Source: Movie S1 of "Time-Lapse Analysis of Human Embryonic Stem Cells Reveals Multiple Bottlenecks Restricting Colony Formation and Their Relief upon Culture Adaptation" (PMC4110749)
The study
The authors film single human embryonic stem cells after dissociation and replating, track them and their progeny, and compare karyotypically normal sublines with late-passage, karyotypically abnormal ("adapted") sublines, with or without the ROCK inhibitor Y-27632 and at different plating densities.

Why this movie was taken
It shows the normal subline H7.s14, sorted for the undifferentiated-state surface marker SSEA3, dissociated to single cells and plated at low density, without Y-27632. The image is greyscale transmitted light (contrast method not stated in the text supplied); there is no fluorescent reporter. Yellow circles and orange numbers 1–18 mark the initial tracked cells; a label of C plus a number denotes a colony derived from that cell. The movie also includes reconstructed lineage trees, drawn below a smaller image, with plating time in hours on the vertical axis; a branch is a division and a red cross is a cell death. One frame was taken every 10 min for 72 h from plating, at 37°C and 5% CO2; the clock is printed in hours. No scale bar is seen.

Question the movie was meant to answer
What does each plated normal cell, and any progeny, do over the 72 h after plating?

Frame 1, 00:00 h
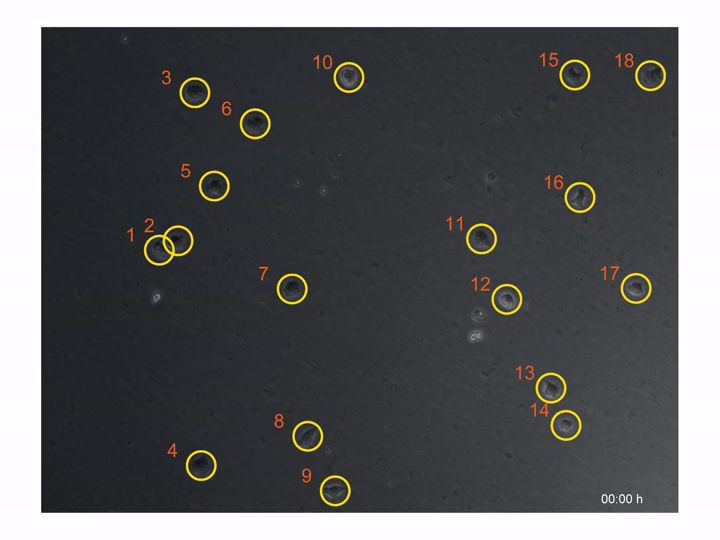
Human embryonic stem cells normally live as tightly packed epithelial colonies, where E-cadherin junctions join neighbours and integrins hold them to the matrix, and both kinds of contact feed survival signals into the cell. Other work shows that dissociation abruptly removes the junctions and releases Rho/ROCK-driven actomyosin contraction, which causes blebbing and often apoptosis. Y-27632 would dampen that contraction, but here it is absent. These karyotypically normal H7.s14 cells must therefore attach, spread, survive and enter division largely on their own, and sorting for SSEA3 means that differences in their fate are less likely to come from cells that had already differentiated. The movie asks which of the 18 founders pass each of these hurdles.

At the start of the clock, the founders are small and mostly isolated, with no colonies and no broad, flat lamellae. They are not all equally rounded: cell 16 is three-pointed, cell 8 spindle-shaped and cell 13 angular, so some have probably begun to adhere before the first recorded frame. Most sit several cell diameters from any neighbour, so cadherin contact is unavailable to them; cells 1 and 2 lie close enough that they may touch, and 13 and 14 are near each other. The small, bright unnumbered bodies are probably dead cells or fragments left from dissociation. A single frame cannot show which founders are firmly attached or already committed to die.

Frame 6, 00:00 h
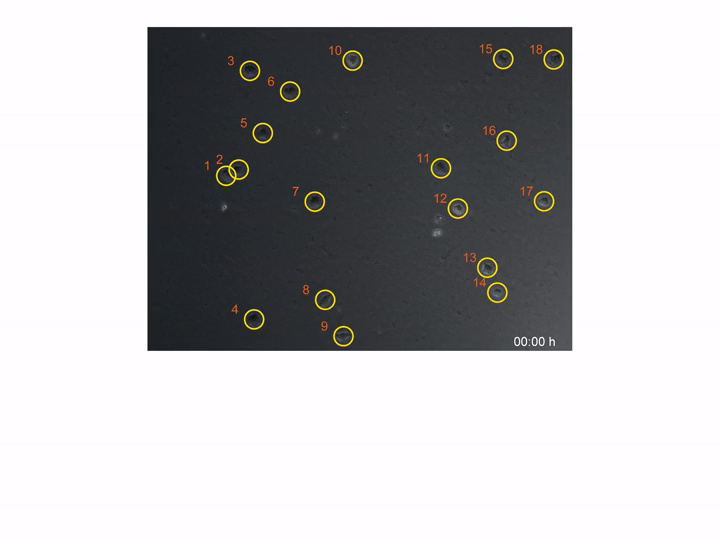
The cells have done nothing new, because no culture time has passed: the clock still reads 00:00 h and all 18 founders keep the same positions relative to one another. The field is only displayed smaller, so the cells' reduced size is not shrinkage or rounding up, and the closer spacing is not migration or aggregation. Cells 1 and 2 remain the only pair that may be touching, and no founder has yet visibly spread, divided or died.

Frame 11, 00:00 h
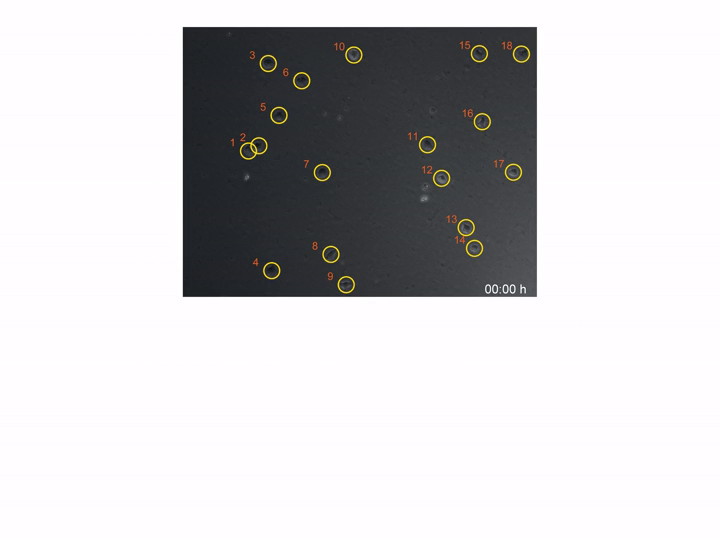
The founders are still at the moment of plating: the clock remains at 00:00 h, and all 18 keep the same shapes and relative spacing, so the further reduction in their displayed size is not contraction or migration. No recorded time has passed in which ROCK-driven blebbing, spreading or death could show itself, and the absence of these events therefore says nothing yet about how well the cells tolerate dissociation without Y-27632. What this does fix is the shared starting point, 18 single founders with no progeny, against which each later division or death can be timed. Plating sets a common clock for the cells but probably not a common cell-cycle stage, because the SSEA3 sort selects on a surface marker and not on cycle position; founders that survive could therefore reach their first mitosis at quite different times.

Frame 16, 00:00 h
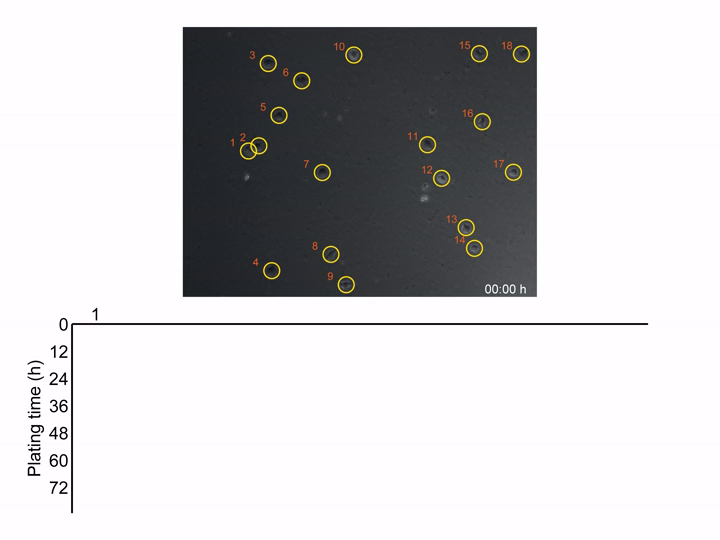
The founders have still done nothing: the clock remains at 00:00 h, and all 18 keep the same form and spacing. The newly drawn plating-time axis carries only the heading for cell 1, with no line, branch or cross beneath it, so no survival, division or death has yet been recorded for that cell.

The axis matters because the timing of each event can hint at which hurdle a cell failed. From other work, death within the first hours would fit the actomyosin-driven response to lost contacts, whereas death after a day or more, or after a division, would suggest that a cell had survived dissociation but could not sustain growth in isolation. Cell 1 is not a typical isolated founder, since it may touch cell 2; any survival advantage it shows could partly reflect that contact, though a still image cannot show whether a junction exists.

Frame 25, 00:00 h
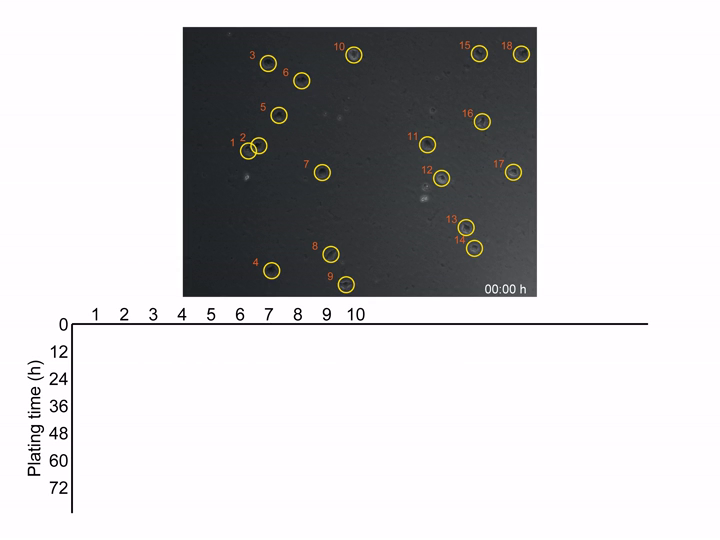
The founders have not changed: the clock still reads 00:00 h, and all 18 cells keep the same form and spacing while headings for cells 2 to 10 join cell 1 on the plating-time axis. These headings appear one after another only because they are being drawn in; they do not mean that the cells attached or entered the cycle in that order. No line, branch or cross hangs beneath any of them, so no fate has been recorded yet.

Giving each founder its own column matters biologically because loss after dissociation is decided cell by cell. A final cell count could not tell many cells dividing once from a few dividing repeatedly while the rest die, whereas separate lineages can. Cells 1 and 2 are a caution here: if they do touch, their fates may not be fully independent, even though they are scored separately.

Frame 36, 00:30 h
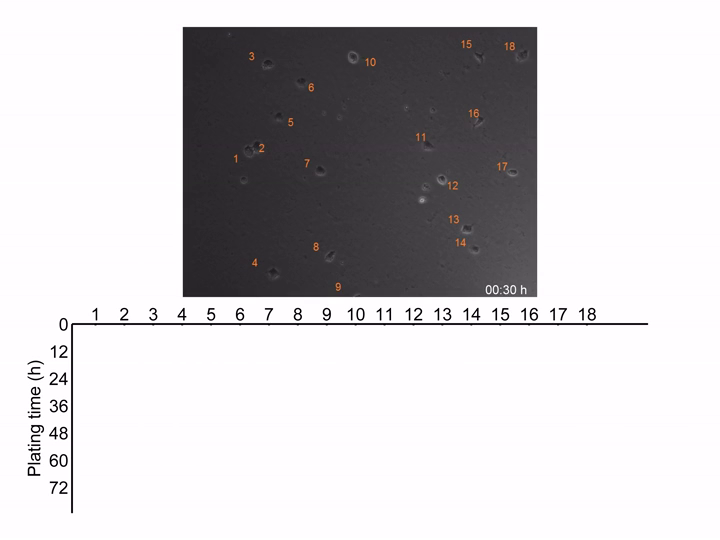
The founders are interacting with the substrate, and to different degrees. By 00:30 h, cells 11, 13, 15 and 16 look angular and cells 8 and 17 elongated, which suggests that integrin adhesions are holding parts of their edges while actin reshapes the rest; cell 16 is starting to draw out a thin process. Cells 10 and 12 remain rounder, probably with less adhesion or more cortical tension. Cell 1 is rounded and knobbly, and its outline changes between frames. Other freshly plated human ES cells commonly bleb dynamically before they attach (PMC6414319), which may be what cell 1 is doing, although frames 10 min apart cannot resolve single blebs.

Cell 9 shifts by about a cell diameter to the edge of the field while most others barely move. Its elongated form at 00:10 h fits crawling, but drift of a loosely attached cell is also possible, and leaving the field would not mean death. Cells 1 and 2 stay side by side. No founder has visibly divided or died, so all have passed the first half hour, too short a time to show tolerance of dissociation.

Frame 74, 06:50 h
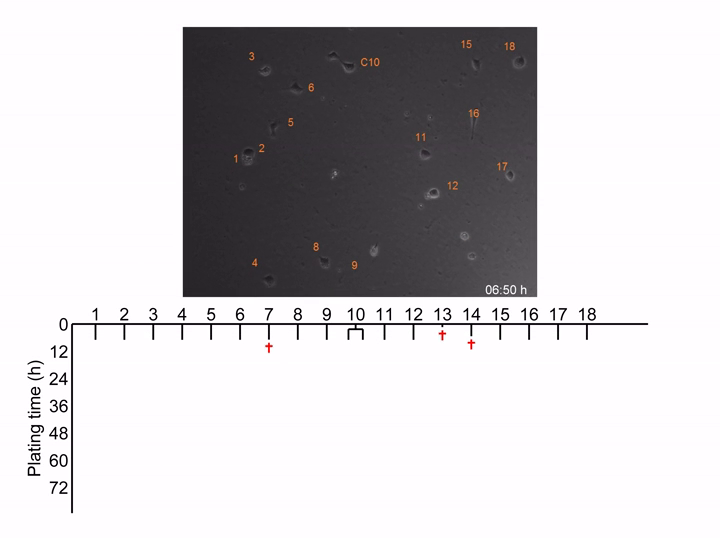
The founders are now diverging, with three deaths and one division in under seven hours. Cell 13 rounds up by 01:10 h and is scored dead at 01:20 h, and its neighbour 14 follows at 05:20 h; both looked angular and attached at first. Cell 7 crawls and elongates, then roughens, rounds up and breaks into fragments by 06:50 h, so attachment and motility did not guarantee survival. Other work describes the same path in some freshly plated human ES cells, which attach, detach and then bleb apoptotically (PMC6414319). The timing fits ROCK-driven contraction leading to apoptosis, but contraction is not measured here, and damage from sorting could also contribute.

Cell 10 rounds tightly from about 01:40 h and cleaves at 02:20 h. It had almost certainly replicated its DNA before plating, so this division does not show that it can start a new cycle in isolation. Its daughters elongate and move apart but stay linked by a thin process, perhaps a persisting midbody bridge or a trailing extension.

Cell 9 returns to the field and repeatedly changes shape, supporting active crawling over drift. Cell 16 stretches into a thin process, while cells 1 and 2 remain together.

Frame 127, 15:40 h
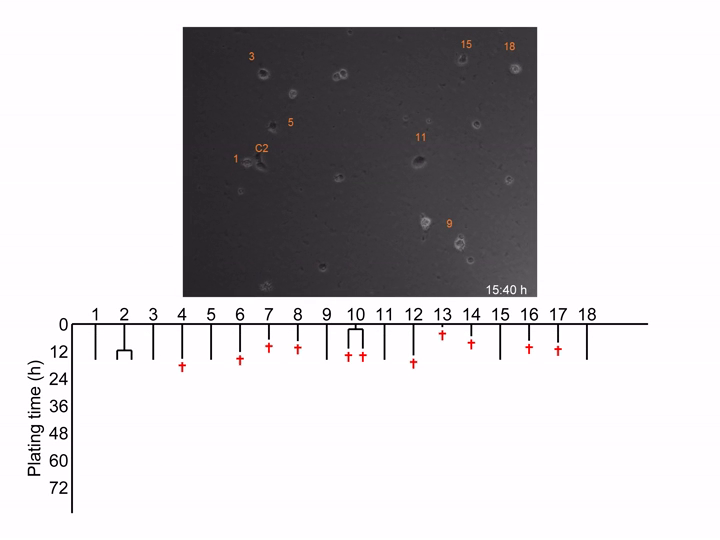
Loss is now outpacing division. Cells 16, 8 and 17 are scored dead between 07:20 and 08:10 h, then 6, 12 and 4 between 12:20 and 15:20 h, leaving eight of the 18 lineages. Cell 16, still stretched thin at 07:00 h, collapses into a small round body within about 20 min, so it too attached before dying. The later deaths suggest that failure is not confined to an immediate contraction response; inadequate survival signalling probably contributes.

Cell 10's daughters draw together by about 08:00 h, then from 08:30 h become bright and lumpy, changing shape for some two hours before both are scored dead at 10:50 h, which fits apoptotic blebbing. Cell 9 crawls up to cell 12 by about 09:20 h, wanders off at 10:20 to 11:00 h, returns to touch it by 12:10 h and is still within about a cell diameter when cell 12 dies at 13:50 h. Repeated contact, even between sisters, is therefore not sufficient protection; whether cadherin junctions formed is not visible.

Cell 2, still beside cell 1, rounds for mitosis from about 10:30 h and cleaves at 11:40 h into two spreading daughters. With mitosis this late, it probably completed some DNA replication after plating. Cell 1 stays round and undivided, so neighbours can behave differently.

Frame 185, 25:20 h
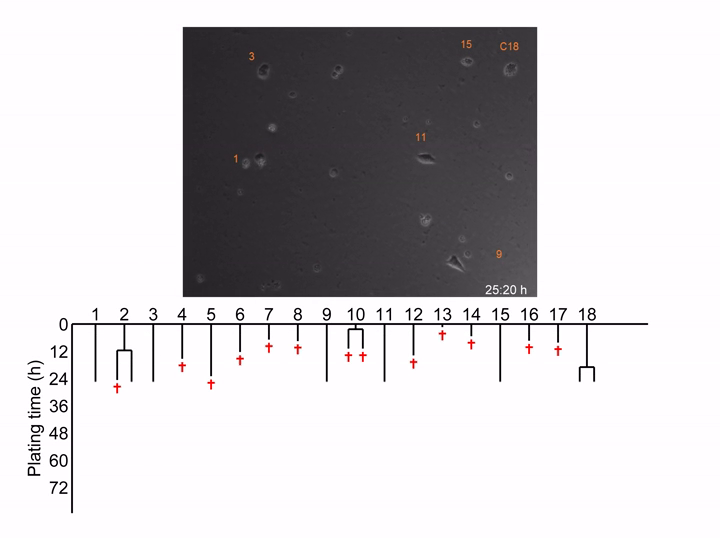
The normal cells are still being lost, and entering mitosis does not rescue a lineage. Cell 5 stays attached for most of a day, then shrinks to a small, bright, round body and is scored dead between 22:10 and 23:40 h. One daughter of cell 2 dies by 25:20 h, roughly 12 to 14 h after birth, while its sister persists beside cell 1. Sisters can therefore differ in fate, perhaps because of unequal adhesion or stress; their surroundings were much alike. Seven of the 18 lineages remain.

Cell 18 divides at about 18:50 h, late enough that it probably passed much of its cycle on the dish. Its daughters separate slightly, then sit compactly together by 25:20 h, which would allow cadherin contact, though no junction is visible.

Cell 9 rounds up while moving away, then respreads without dividing, extends several protrusions and becomes wedge-shaped, which fits renewed adhesion and polarised crawling. Cell 11 elongates; cells 1, 3 and 15 survive undivided, so survival and cycling are separate hurdles.

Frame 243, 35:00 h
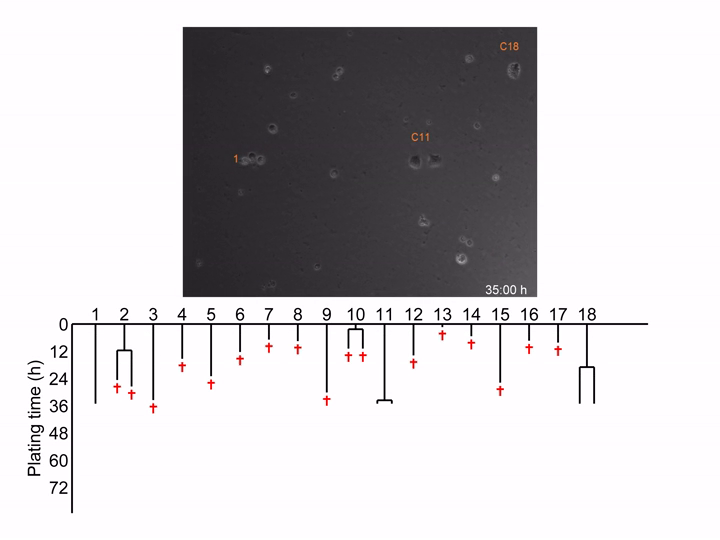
The normal cells are now dying despite having adhered and, in some cases, spread widely, and only lineages 1, 11 and 18 remain. Cell 15 is scored dead by 27:00 h, and cell 2's remaining daughter by 28:30 h, ending that lineage. Cell 9 holds a broad, several-pointed shape at 28:30 h, then by 30:10 h has collapsed into a bright, lumpy body and is scored dead. So abrupt a collapse fits apoptotic contraction and blebbing, and shows that renewed adhesion was not lasting protection. Cell 3 shrinks by 33:20 h and is dead by 35:00 h.

Cell 11 broadens, rounds for mitosis at 33:20 h and has two separate, respreading daughters by 35:00 h. Cultured human ES cells often cycle in under a day, so this first division suggests delay, perhaps while adhesion recovered. Cell 18's daughters remain together, alive but undivided about 16 h after birth. Cell 1 stays small and undivided, now without a living neighbour.

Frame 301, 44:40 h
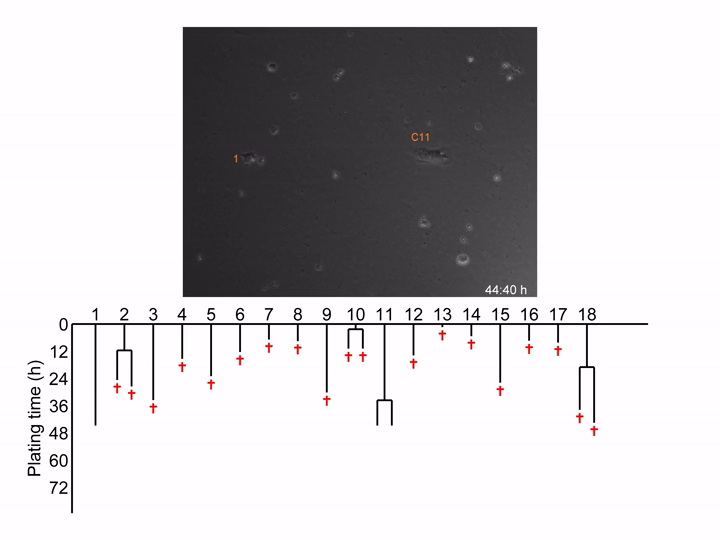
The normal population is now down to two lineages and three living cells, because both daughters of cell 18 die without dividing. One breaks up and is scored dead at 37:50 h, about 19 h after birth. By 38:30 h its sister too has rounded into a bright body, and it stays rounded for about five hours beside the remains before fragmenting at 43:30 h. This pair had stayed together for hours, so sustained closeness was not enough. The sister's early rounding suggests that it lost adhesion well before dying, perhaps stressed by its dying partner, though a shared inherited defect would look the same.

Cell 11's daughters behave differently. They spread flat, extend toward each other, meet by about 39:50 h and by 44:40 h form one low, elongated two-cell patch. This probably begins rebuilding the epithelial contact lost at dissociation, combining adhesion to the substrate with contact between sisters, though junctions themselves are not visible.

Cell 1 is still alive and undivided, but it changes state. After about 40 h as a small, bright, knobbly body, it spreads between roughly 40:30 and 42:30 h into a darker, flatter, angular cell beside the remains of cell 2's daughters. In other human ES cell cultures blebbing usually gives way to spreading within an hour or so of plating (PMC6414319), so this recovery is remarkably late. Spreading has not yet brought division.

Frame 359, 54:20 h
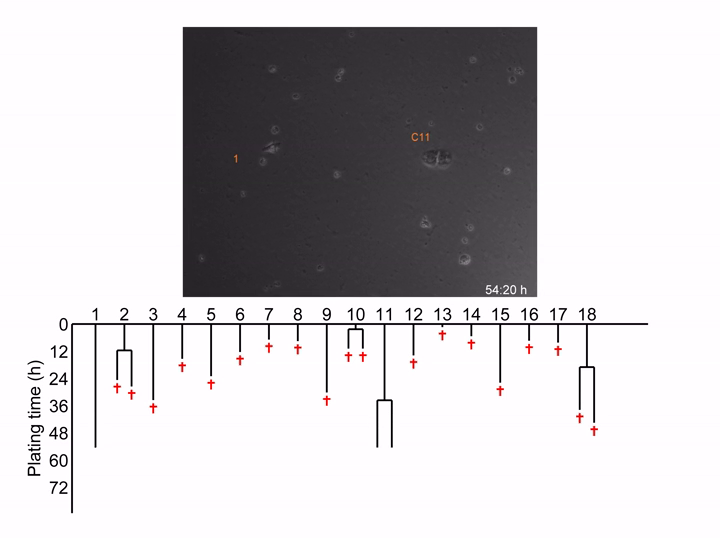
Loss has paused: for the first time since the early deaths, nearly ten hours pass with no death and no division, and the same three cells remain alive.

Cell 11's daughters remain together and change from a low, elongated patch into a shorter, thicker oval, with a distinct bright line between two dark cell bodies from about 48 to 49 h. This looks like compaction, in which cadherin adhesion and cortical actomyosin probably draw the sisters together; the line could be a shared border or a narrow cleft, so junctions remain unproven. About 21 h after birth, neither has divided again.

Cell 1 finally leaves its place, and takes debris with it. It stretches along the two remnants left by cell 2's daughters by 51:10 h, then draws over the nearer one at about 52:00 h. From then on a bright spot moves with the cell while the farther remnant stays behind, and by 54:20 h cell 1 lies beyond that remnant as an elongated body. It may have engulfed the dead cell, as healthy neighbours do in mouse blastocysts (PMC8085119), or simply be dragging it on its surface; transmitted light cannot tell. The stationary remnant argues for crawling over drift. Cell 1 can therefore adhere and move while still undivided after 54 h, perhaps because its cycle is arrested or very slow.

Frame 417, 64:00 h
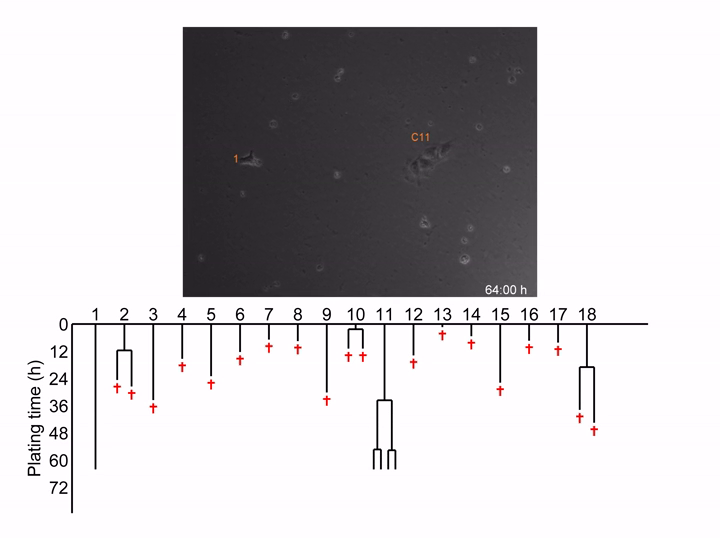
Lineage 11 is now cycling: both daughters divide at about 55 to 56 h, nearly together, roughly 22 h after birth, giving the first four-cell family. At 54:50 h they are still a broad, two-cell oval with a clear border; by 55:00 h the pair has pulled in sharply, and bright rounded bodies remain until about 56:30 h. Rounding took about 10 min, whereas the earlier thickening took hours, so compaction and mitotic rounding look like separate processes. By 57:30 h the cells are respreading, and by 64:00 h all four form a low, elongated, irregular patch. This cycle is much shorter than the 33 h founder 11 took to divide, supporting an early delay after plating. Near-synchrony probably reflects shared birth time; in other human ES cells, sisters also tend to have similar G1 lengths (PMC6782112). Contact and matrix adhesion may help the cells stay alive and cycling, though neither is tested here.

Cell 1 repeatedly elongates, contracts and respreads. It reaches back to the second remnant of cell 2's daughters, pulls over it between about 59:30 and 60:10 h, and afterward carries bright lumps while no remnant is left in that place. This repeats its earlier pickup and again fits engulfment or sticking. It ends as a pointed wedge away from its 54:20 h position, still undivided at 64 h, so motility has not brought proliferation. Nobody dies, leaving five living cells.

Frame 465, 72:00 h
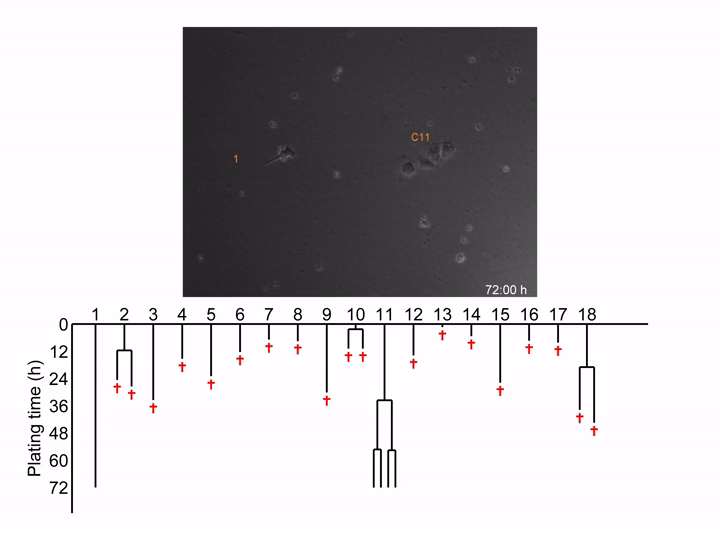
The surviving normal cells hold on to 72 h but do not expand further: nobody divides or dies, leaving five living cells. Lineage 11's four cells are only about 16 to 17 h old, short of their mothers' cycle of roughly 22 h, so the lack of a third division does not imply arrest. They draw into more distinct, thicker bodies, and by 72:00 h the end cell sits apart from the other three, so contact is still being remodelled and this is not yet a tight epithelial colony.

Cell 1 crawls toward C11, mostly before about 67:20 h, still carrying bright lumps. It rounds up at about 68:20 and again near 69:10 h without dividing, then respreads with a broad front and a thin tail pointing back along its path. The tail is therefore newly made, not a rear dragged along the whole journey; as the front advances it lengthens, which suggests that its tip adheres and retracts slowly. The cell remains undivided, though a very slow cycle is possible.

Overall, 16 of 18 lineages died out. Four founders divided, but only lineage 11 completed a second round. Death and failure to re-enter mitosis both limited growth; this movie alone cannot attribute that to lacking Y-27632.

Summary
Dissociation strips human ES cells of cadherin contact. Other work shows that ROCK-driven contraction then threatens survival, so each cell must attach, survive and resume cycling largely alone. Here most normal founders failed. Many were angular or crawled within hours, yet ten of 18 lineages were lost by 15:40 h, including cell 10, whose early division (02:20 h) produced two daughters dead at 10:50 h. Cell 2 divided at 11:40 h and cell 18 at about 19 h, but their daughters also died, by 27:30 and 43:30 h. Undivided founders that had spread or stretched out, such as 9 and 16, died too, so adhesion alone did not protect them; nor did contact, since cell 12 died with cell 9 close by. Founder 11 divided at about 33:40 h. Its daughters spread, met, and both divided at about 55 to 56 h, making four cells that remained alive at 72 h. Cell 1 stayed alive and undivided: a rounded, knobbly body for about 40 h, it then spread, crawled from about 51 h and gathered up the remains of cell 2's daughters. Nobody died after 43:30 h.

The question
The movie answers it clearly for these 18 founders. Thirteen died without dividing; three (2, 10 and 18) divided once and lost both daughters; one (11) completed two rounds and left four living cells; and one (1) survived undivided. The 15:40 h frame shows the early losses, 44:40 h shows only 1 and C11 remaining, and 72:00 h gives the complete trees. Many deaths can be matched to cells becoming small, bright remnants, although exact timing relies on the authors' scoring. The causes are only partly accessible: with no Y-27632, higher-density or adapted-cell comparison here, and no molecular reporter, the movie cannot assign the losses to ROCK, isolation or cell-cycle arrest.

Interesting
Sisters shared their final outcome: both died in lineages 2, 10 and 18, though up to about six hours apart, and both divided in 11. This could reflect inherited damage or survival state, or shared surroundings. Confidence is low with four pairs. Separating sisters after birth, with p53 and caspase reporters, could distinguish these.

Founder 11 took about 33 h to divide, but its daughters took only about 22 h and divided nearly together; sister human ES cells elsewhere also tend to share G1 length (PMC6782112). Recovery after plating may have delayed the founder. The timing is firm, the interpretation moderate, because its cycle phase at plating is unknown. A FUCCI reporter in many founders would test this, and E-cadherin imaging would show whether sister contact matters.

Cell 1 spread only at about 40:30 to 42:30 h, whereas in other human ES cell cultures blebbing usually gives way to attachment within an hour or so, and cells that fail to attach die (PMC6414319). Surviving so long unspread is clear; whether contact with cell 2 and its daughters helped is a guess. It then took up or stuck to both dead neighbours, at about 52 and 60 h. Neighbours clear dead cells in mouse blastocysts (PMC8085119), but engulfment is unproven here; membrane and phosphatidylserine labels would settle it. It may be arrested, cycling slowly or differentiating, which EdU labelling, p21 and OCT4 staining after tracking would separate.

